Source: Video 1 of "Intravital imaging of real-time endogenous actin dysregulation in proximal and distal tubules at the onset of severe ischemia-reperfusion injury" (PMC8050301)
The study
The authors deliver an EGFP-actin plasmid to rat kidneys by retrograde renal vein injection (hydrodynamic gene delivery), wait two weeks, clamp both renal pedicles for 60 min, release the clamps, and image the live kidney by two-photon microscopy.

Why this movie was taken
It tests kidney function 24 h after blood flow was restored, in an anaesthetised male Sprague-Dawley rat that had both gene delivery and injury. A mix of dyes was infused through the jugular vein: small 4-kDa FITC-dextran (green), large 150-kDa TRITC-dextran (red) and Hoechst 33342 (blue, nuclei). Any EGFP-actin would also be green. Tubules have their own autofluorescence, normally stronger in proximal than distal tubules. Large dextran normally stays in blood vessels; small dextran can be filtered. Single field, 60× objective. The text mentions imaging over 1 h; the frame interval is not given, and no clock or scale bar is visible in the two frames checked.

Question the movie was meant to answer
Where do the small and large dextrans go after infusion, and how do vessels and tubules handle them?

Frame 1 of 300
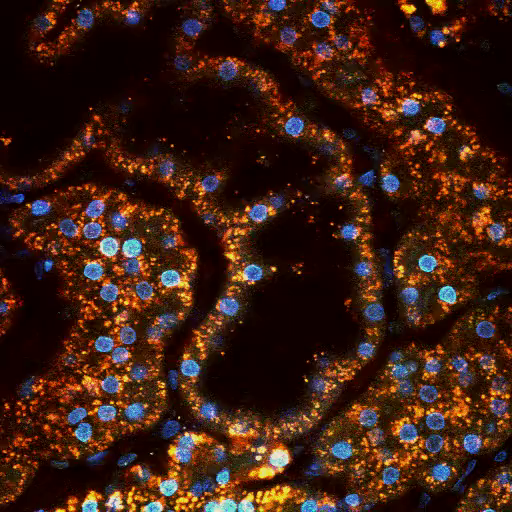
This is the living renal cortex, where peritubular capillaries run between tubules. Normally glomeruli filter plasma, holding back 150-kDa dextran while letting 4-kDa dextran through. Proximal cells then reclaim water and solutes and endocytose filtered proteins and some dextran, while unreabsorbed small dextran becomes concentrated downstream. The infusion therefore asks three things 24 h after ischemia: whether blood flows, whether vessels hold the large dextran, and whether filtrate reaches and moves along the tubules.

At this moment neither dextran has visibly arrived. The capillary spaces and open lumens are both dark, yet Hoechst already marks nuclei, so the dye was probably given earlier or has entered ahead of detectable dextran. Slender nuclei between tubules probably belong to endothelial or interstitial cells. The epithelial cells are packed with granules, most likely autofluorescent lysosomes of proximal tubule, although earlier dextran uptake could add to them.

The central tubule has a wide lumen and a thin, uneven epithelium, with granular fragments inside, which fits injury with flattening and shedding. Its neighbours show no clear lumen, through swelling, collapse or simply a grazing optical section. A few nuclei are especially bright, but this frame alone cannot separate chromatin condensation, stronger Hoechst uptake or EGFP-actin signal.

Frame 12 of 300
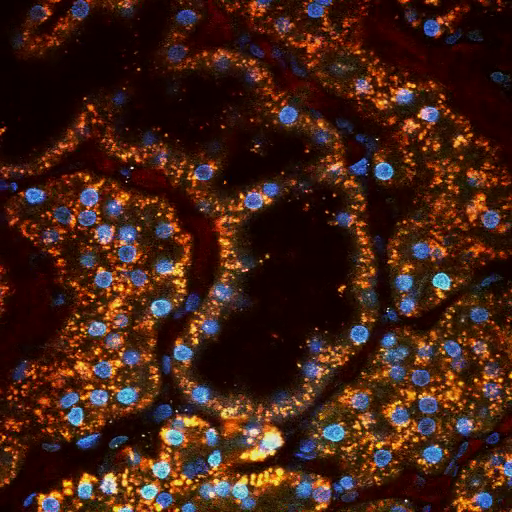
The large dextran is now entering the peritubular circulation, so blood is reaching at least part of this cortex 24 h after ischemia. Vascular spaces stay dark until near the end of the interval, then TRITC-dextran rises faintly in the channel along the left of the central tubule and in the broad spaces at the outer edges of the field. This late onset looks like the leading edge of the infusion carried in plasma. Other channels, including stretches along the right of the central tubule, remain darker. They may lie on slower paths, be poorly perfused after injury, or be interstitial clefts; one early moment cannot decide.

The wide tubule lumens remain dark, so neither dextran has detectably reached them. The 4-kDa dextran should travel in the same plasma, but is not yet distinct. Several nuclei dim or disappear while neighbours come into view, which fits a slight focal shift rather than altered chromatin.

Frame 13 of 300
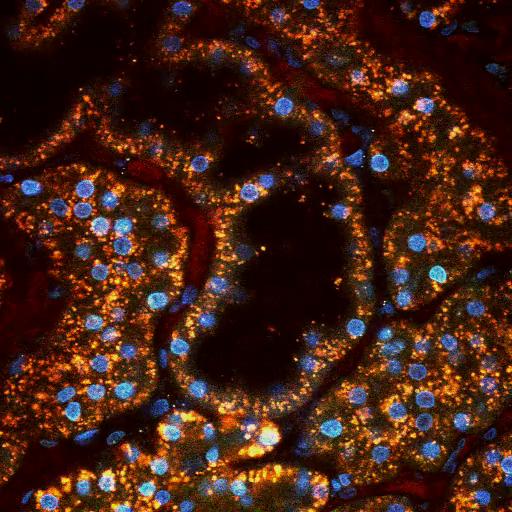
The large dextran is building up in the peritubular plasma as more of the infusion arrives. TRITC-dextran strengthens over this single step in the capillary between the central tubule and its left neighbour, in the vessel above and to the right of the central tubule, and in one among the lower right tubules. Several vessels brightening together suggests a shared rise in plasma concentration, so these paths are perfused.

Filling is uneven. The channel along the right flank of the central tubule stays dark, which keeps slow or absent flow possible, though it could still be interstitium or a vessel mostly out of plane. Within the left capillary, darker stretches separate brighter ones, perhaps where red cells exclude dye or the vessel leaves the optical section.

The signal stops at the edges of the filled vessels, with no visible leak so far, but it is too faint and early to judge barrier integrity. Tubule lumens remain dark, and FITC-dextran is still not distinct in plasma, so filtration cannot yet be assessed.

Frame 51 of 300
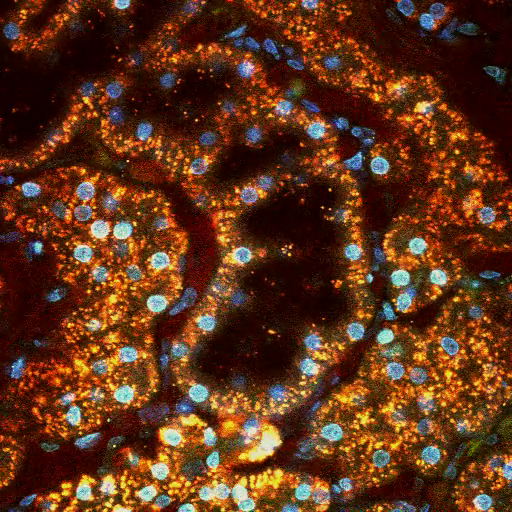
The large dextran settles to a steadier level in the peritubular plasma after a brief crest. TRITC-dextran peaks in the left capillary and lower right vessel within the first few frames, slips back, and then holds, as expected when the leading edge of an infusion mixes into the whole blood volume. The left capillary stays filled and sharply bounded, so no leak is visible.

Beside the right flank of the central tubule, a broad vessel holding faint TRITC-dextran comes into view when the focus shifts midway. Part of that channel is therefore a vessel that was out of plane; the narrow strip below it stays dim and could still be interstitium or poorly filled.

The overall brightening midway is probably not biological. The TRITC range and then the FITC range each step up within a few frames in every structure bright enough to show it, including epithelial granules, which points to raised detector settings, and the brighter nuclei appear as focus changes. It therefore gives no evidence of extra Hoechst uptake.

In the very last frame a faint FITC haze appears beside the upper left capillary and between tubules at the lower right, perhaps the first 4-kDa dextran. The wide lumens contain no detectable filtered dextran.

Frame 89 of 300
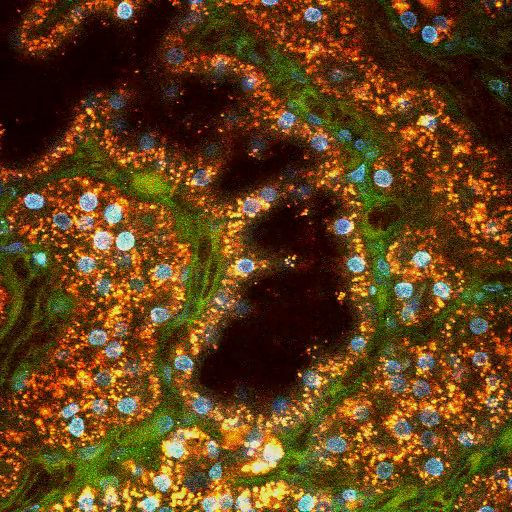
The 4-kDa dextran has now arrived in force, entering the peritubular plasma and probably crossing the fenestrated capillary walls into interstitium. FITC signal jumps in one step at the start of the interval, about 40 frames after the large dextran. Two dyes in the same plasma should arrive together, so the small one was probably infused later.

Filling is uneven. The upper left capillary and the vessels above brighten at once, the rest of the left capillary follows within a few frames, and the channel along the central tubule's right flank still holds TRITC-dextran without FITC before filling some ten frames later and slowly thereafter. That lag fits sluggish flow or diffusion through interstitium beside the vessel. FITC in the upper left capillary peaks early and then falls by about a quarter, as an injected pulse mixes and leaves the plasma.

Blood cells exclude the dye and show as dark shapes. Those in the left capillary change from frame to frame, so cells are moving through. A dark shape in the right flank vessel keeps recurring with a changing outline and nearly vanishes once, so blood cells may be turning or replacing one another slowly there.

The lumens remain dark beside this bright surround. Dye supply is no longer limiting, so filtrate is delayed, poorly formed or obstructed, and no detectable dextran crosses the epithelium inward.

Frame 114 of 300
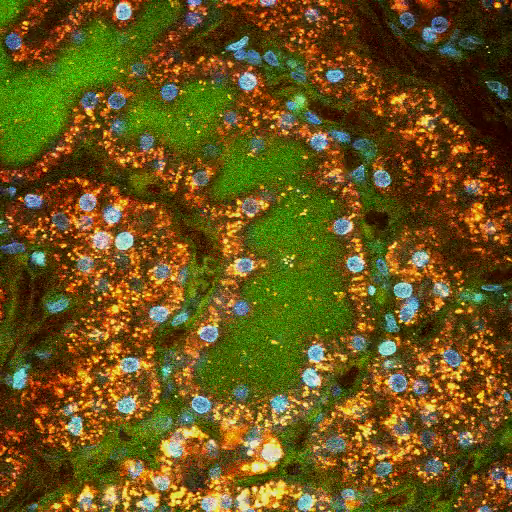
Filtered fluid has now reached the wide tubules: 4-kDa dextran fills their lumens, faintly at first and then strongly within a few frames. It becomes detectable nearly 60 frames after the dye entered the peritubular plasma, so filtrate arrives late at this segment, though without a clock or an uninjured comparison this cannot be called abnormal. The luminal signal is FITC without comparable TRITC, as expected if glomeruli pass the small dextran and hold back the large one. It becomes brighter than the fluid around the tubules, so passive leakage inward is unlikely to be the main source; water reabsorption may also concentrate it.

Filtration to this tubule is therefore not absent, and its lumen is not completely blocked. The upper left lumen fills first and the lower central lumen about one frame later, as expected for a front moving along one folded tubule.

The granular fragments at the lumen's centre stay put, so they are probably attached or the flow is gentle. Dextran fades in several peritubular spaces, perhaps as the plasma pulse clears, though focus also shifts. The luminal dye shows no obvious spread through the epithelium yet.

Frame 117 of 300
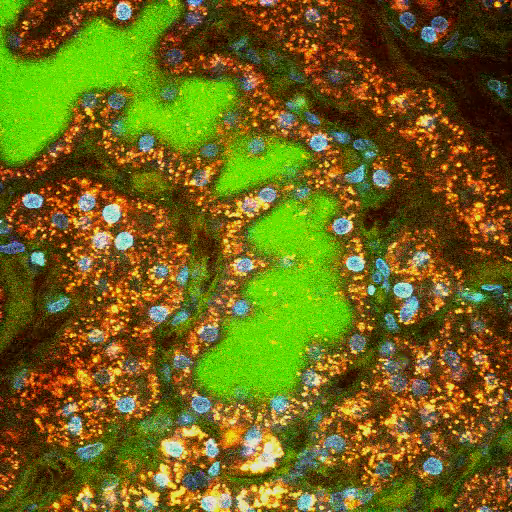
The connected tubule segments are rapidly filling with filtrate rich in 4-kDa dextran. FITC signal climbs at every step, and the lower central lumen catches up with the upper left one. Midway, the central lumen is brighter at its upper end than its lower end, so dextran probably moves down one folded tubule. The newly visible bridge between the two upper left lumens supports that continuity, although near-saturated signal now hides remaining differences. Slow flow seems less likely here than when I raised it.

The lumen edges stay sharp and the surrounding spaces do not brighten with them, so this epithelium shows no gross backleak despite its thinness. Neighbouring tubules without open lumens still show no luminal dextran, consistent with uneven function or simply the optical section.

A nucleus now appears beside the central granular cluster, with cell material partly crossing the lumen as focus shifts. What I called fragments may therefore be the tip of an epithelial fold or an attached cell, rather than shed debris.

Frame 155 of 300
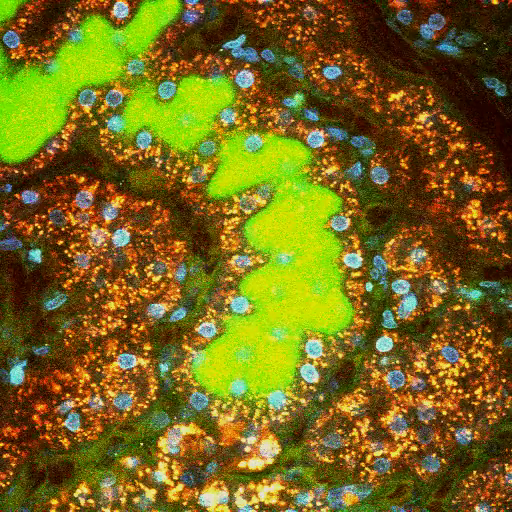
Filtrate keeps moving through this tubule: its dye content rises, peaks and then starts to fall. The lumen gains red-range signal on top of saturated FITC, strongest just before midway, and by the end has lost roughly a tenth to a fifth of that gain in every segment. The upper left and lower central parts fall over much the same period, so the washout shows no clear direction. The lower central lumen is simply richer throughout, perhaps because water reabsorption concentrates dye downstream, or because more fluid lies in the optical section there.

The added signal could mean 150-kDa TRITC-dextran is crossing an injured glomerular filter. FITC spillover into the red detector is much likelier: while the lumen was filling, red rose by about 0.3 units for each unit of FITC, and plasma showed nearly the same ratio when the small dextran entered it. Small TRITC-labelled fragments are possible but not needed.

Nuclei begin to show through the dye late in the interval and probably belong to cells of the tubule wall. The central lumen joins its upper neighbour as the focal plane shifts, strengthening the case for one folded tubule. The interstitium does not brighten, so gross backleak remains undetected, and neighbouring tubules still show no filled lumen.

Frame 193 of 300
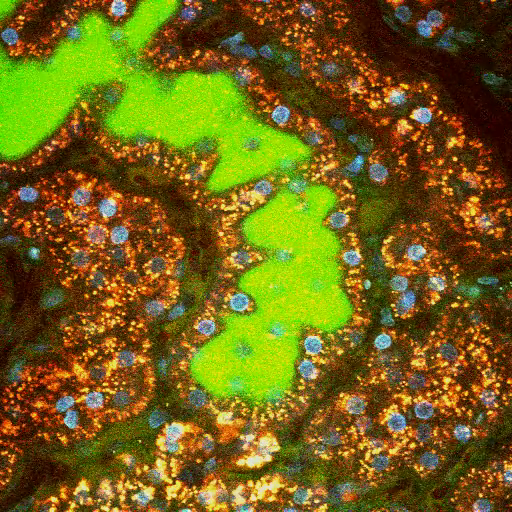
The tubule is now carrying progressively more dilute filtrate, as the concentrated part of the dextran bolus passes. The red-range signal fades steadily in all segments together, to about 70% of its peak gain, and the lower central lumen stays somewhat richer than the upper left. If this signal is FITC spillover, as I suspect, its fall shows the 4-kDa dextran declining even though FITC itself remains saturated. Clearance is much slower than filling, perhaps because plasma keeps supplying dye or flow is sluggish; FITC in the peritubular spaces also falls.

The epithelium is beginning to intrude on the lumen. Wall nuclei seen through the dye are joined by small dextran-excluding shadows, and the dye-filled area has shrunk by a few percent. Focus moves back and forth, but these nuclei were not seen at the same sites before the lumen filled, even when the neighbouring tubules were cut at a similar level. Cells are therefore probably starting to protrude, with slow focal drift as the alternative.

The luminal connections open and close repeatedly as focus shifts, so they do not show contraction or obstruction. No dye builds up around the tubule, so gross backleak remains unseen, and no distinct new FITC uptake stands out among the epithelial granules. The dark shape right of the central tubule is repeatedly replaced by faintly dye-filled plasma, as expected for passing blood cells.

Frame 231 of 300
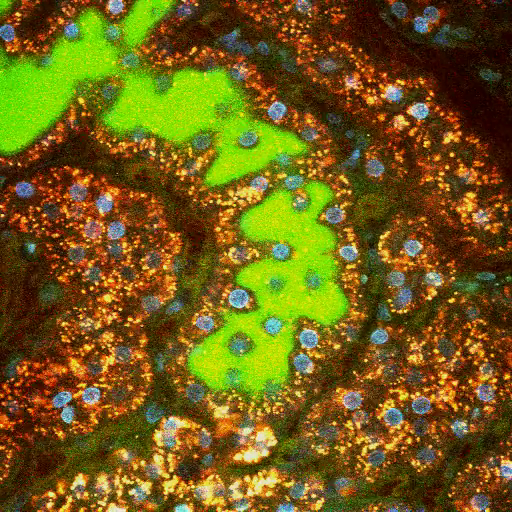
The cells of the tubule wall are now protruding further into the lumen, which still holds a near-steady column of 4-kDa dextran. Dye-free domes around nuclei stand out at the wall and in mid-lumen, more of them and larger as the interval proceeds, and the dye-filled area falls from about 96% to 85% of its extent just after filling. The nuclei dim and return at the same places as focus shifts, so they belong to anchored cells rather than shed cells carried by filtrate.

Focus alone probably does not explain this. The narrowing persists through every swing of the focal plane, and these nuclei were faint or absent before the lumen filled although the neighbouring tubules look much as they did then. Swelling or rounding of injured cells is a likely cause, but a slow drift toward the wall may add to it. Dark cytoplasm around the nuclei shows that these cells still exclude most dextran, arguing against gross membrane rupture here.

The luminal signal changes little, with a small red-range excess in the lower central segment, so continued delivery may balance washout, although slow flow would look similar and saturated FITC could hide a modest decline. In the left capillary, dark shapes keep changing within faintly dye-filled plasma, consistent with continued blood-cell passage. The interstitium gains no dye and granular uptake is not evident, so neither gross backleak nor strong endocytosis is detectable.

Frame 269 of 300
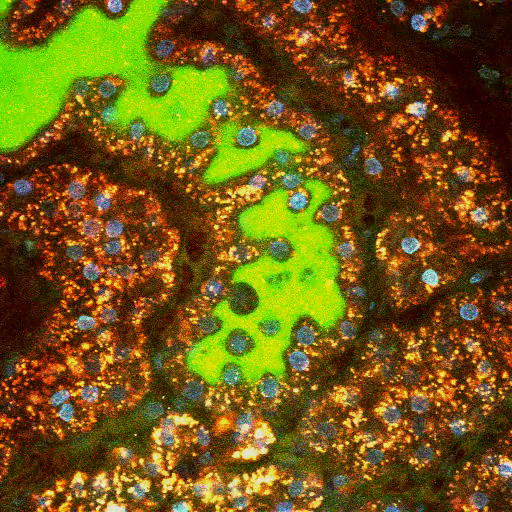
The wall cells keep advancing into the lumen while the tubule still carries 4-kDa dextran with no further clear washout. The dye-filled area falls from about 85% to 75% of its early extent, the domes widen, and some begin to pinch the lower lumen into pockets. The lumen stays FITC-saturated and a slight red-range excess in its central part persists, so continued filtrate supply and sluggish flow remain equally possible.

Where a nucleus ringed by dark cytoplasm sat at the left wall of the central lumen, a round dye-free body without a visible nucleus now projects into the dextran. As focus shifts, this is probably the swollen apical dome of the same cell, sectioned away from its nucleus. Apical blebbing is known after ischemia, but whether this dome will detach cannot be told here. Its sharp exclusion of dextran suggests an intact membrane. Neighbouring tubules now match their earlier appearance a little less well, so focal drift may exaggerate the narrowing.

FITC around the tubules has weakened while the lumen stays bright, so small dextran is clearing from plasma and interstitium and none accumulates beside the full lumen. Dark ovals recur along the right flank, so slow blood cells remain possible there.

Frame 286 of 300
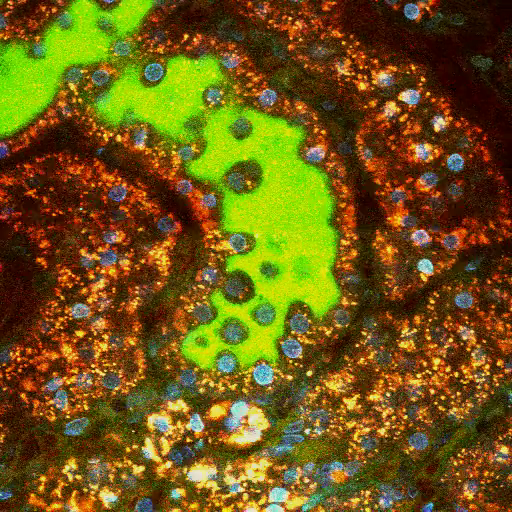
The wall cells occupy still more of the lumen, and they now look clearly like anchored, swollen or domed epithelium rather than shed debris. The dye-free body at the left wall of the central lumen regains a nucleus as focus shifts, supporting my reading that it was one cell sectioned away from its nucleus. Likewise, the small shadows in mid-lumen widen into nucleated cells with dark, dextran-excluding cytoplasm at fixed places, and a small rounded body near the lower end grows from a speck into a ring. The dye-filled area falls to about 70% of its early extent. Such rounded protrusion fits sublethal ischemic injury, although this movie has no uninjured comparison, and the neighbouring tubules change too, so part of the narrowing may be focal drift.

In the last frame alone, the upper central lumen opens into one broad column and the mid-lumen cells shrink. Nuclei change across the field in that single step, so this is a jump of the focal plane. It still helps, because it cuts through fluid lying above or below the domes and shows that this stretch is one unobstructed lumen.

FITC remains saturated and a slight red-range excess persists in places, so flow rate cannot be judged. No dye accumulates in the wall's cytoplasm or the darker surrounding spaces, so gross backleak remains undetected.

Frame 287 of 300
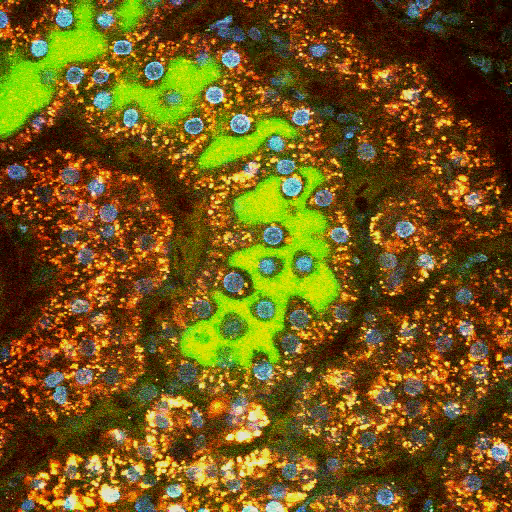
The tubule itself has probably not changed. The previous frame was a brief jump of the focal plane; the kidney has now swung back, so nuclei are replaced across the whole field in one step and the lumen again looks much as it did two frames ago. The broad column of 4-kDa dextran therefore appears split by granular cytoplasm and domed cells, which is no evidence of sudden collapse or new obstruction.

This plane shows how the domed cells are anchored. Two faint mid-lumen shadows in the central segment become sharp nuclei ringed by dextran-free cytoplasm, while the large dome farther up gives way to granule-rich epithelium continuous with the wall. These cells probably keep most granules toward their base and push clearer cytoplasm into the lumen, as swollen or blebbing proximal cells can.

The left capillary holds only faint dye, so plasma still carries some dextran, far less than the lumen. No dextran spreads visibly into the cytoplasm between the luminal pockets, again arguing against gross backleak.

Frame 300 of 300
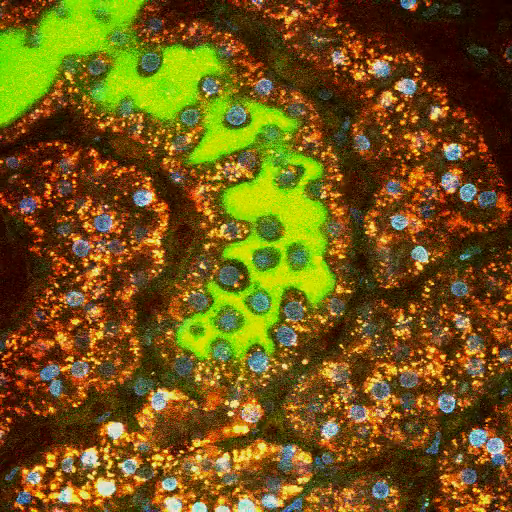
The tubule ends the movie still holding a column of 4-kDa dextran, with no further clear washout, in a lumen that domed wall cells have narrowed to about 70% of its dye-filled extent soon after filling. The narrowing holds steady here. As focus moves back and forth, faint bridges link the upper left, middle and central pockets, as expected for one folded tubule rather than sealed compartments. The domed cells lose and regain their nuclei at fixed places and keep dextran out of their cytoplasm, so they remain anchored with largely intact membranes. A small rounded body near the lower end also stays put, probably a cell tip or bleb.

Plasma in the left capillary looks faint and varies with focus, so the lumen remains far richer in dye than its blood supply. Overall, this kidney perfuses and filters small dextran 24 h after ischemia, but filtrate reaches this tubule well after dye reaches its capillaries and then clears slowly, without visible backleak or strong uptake. Its epithelium probably swells or rounds into the lumen meanwhile, although focal drift contributes. Neighbouring tubules never show filled lumens, so recovery may be uneven, although sectioning could explain this. Saturated FITC leaves late flow and small leaks unresolved.

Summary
In this cortex, peritubular capillaries deliver plasma while glomeruli, outside the field, supply filtrate to the tubules. With no clock, timing is by frame.
- Before frame 11, vessels and open lumens are dark.
- From frames 11–14, 150-kDa TRITC-dextran enters the capillaries unevenly, showing reperfusion, then settles to a steady level. The general brightening at frames 34–38 is probably a change of detector settings.
- At frame 52, 4-kDa FITC-dextran enters plasma abruptly and probably spreads into interstitium, later along the central tubule's right flank, while lumens stay dark.
- From about frame 109, filtrate reaches a wide, thin-walled, probably folded tubule, the upper left part about one frame before the lower central part. Its lumen becomes brighter than its surroundings, favouring filtration, with water reabsorption possibly concentrating the dye.
- At frames 130–136, a red-range signal peaks in the lumen, then fades in all segments together to about 70% of its peak gain by frame 193, consistent with a bolus giving way to more dilute filtrate.
- From about frame 141, wall nuclei show in the lumen, and from about 170 to 300 domed, dextran-excluding cells narrow the dye-filled area to about 70%. They keep fixed places as focus shifts, so they look anchored and largely intact.

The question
The movie answers this partly. Large dextran enters the vessels and stays there: once FITC spillover is allowed for, plasma TRITC changes little between frames 50 and 155. Small dextran reaches plasma and probably interstitium (frame 52), then fills one tubule through apparent filtration (from frame 109), nearly 60 frames later. Plasma FITC in the upper left capillary then falls to under half its peak while the lumen stays full, without visible backleak or granular uptake. Perfusion and filtration therefore persist here 24 h after ischemia, but late arrival, slow washout and undetected uptake would all fit impaired tubular function.

Neither normal function nor its loss is established: there is no uninjured comparison, neighbouring tubules show no filled lumens, and saturated FITC hides flow rate and small leaks. The luminal red-range signal is probably FITC spillover, since lumen and plasma share nearly the same red-to-FITC ratio, but a little large-dextran filtration cannot be excluded.

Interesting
1. Epithelial cells bulge progressively into the lumen (frames 141–300). This could be sublethal swelling or blebbing during imaging. I am confident they protrude and exclude dye, and fairly confident the change is partly real, because neighbouring tubules look similar to about frame 260; slow focal drift must contribute later. Z-stacks over time in sham and injured kidneys, with a membrane-integrity dye and a brush-border marker, would test it.

2. Only one apparently continuous tubule fills, while neighbours show no open lumen. This could reflect nephron-by-nephron recovery, collapse, a different segment type or sectioning. The difference is clear; its cause is not. Volume imaging, segment markers and tracing tubules back to glomeruli could decide.

3. Filtrate appears nearly 60 frames after small dextran enters nearby plasma. Low filtration, slow tubular flow or a late nephron segment could explain this; strong autofluorescence favours proximal tubule (PMC8988037), where filtrate should come early. The delay is clear in frames, but not its duration or cause. Timed boluses in sham and injured kidneys, with a glomerulus in view, would test it.

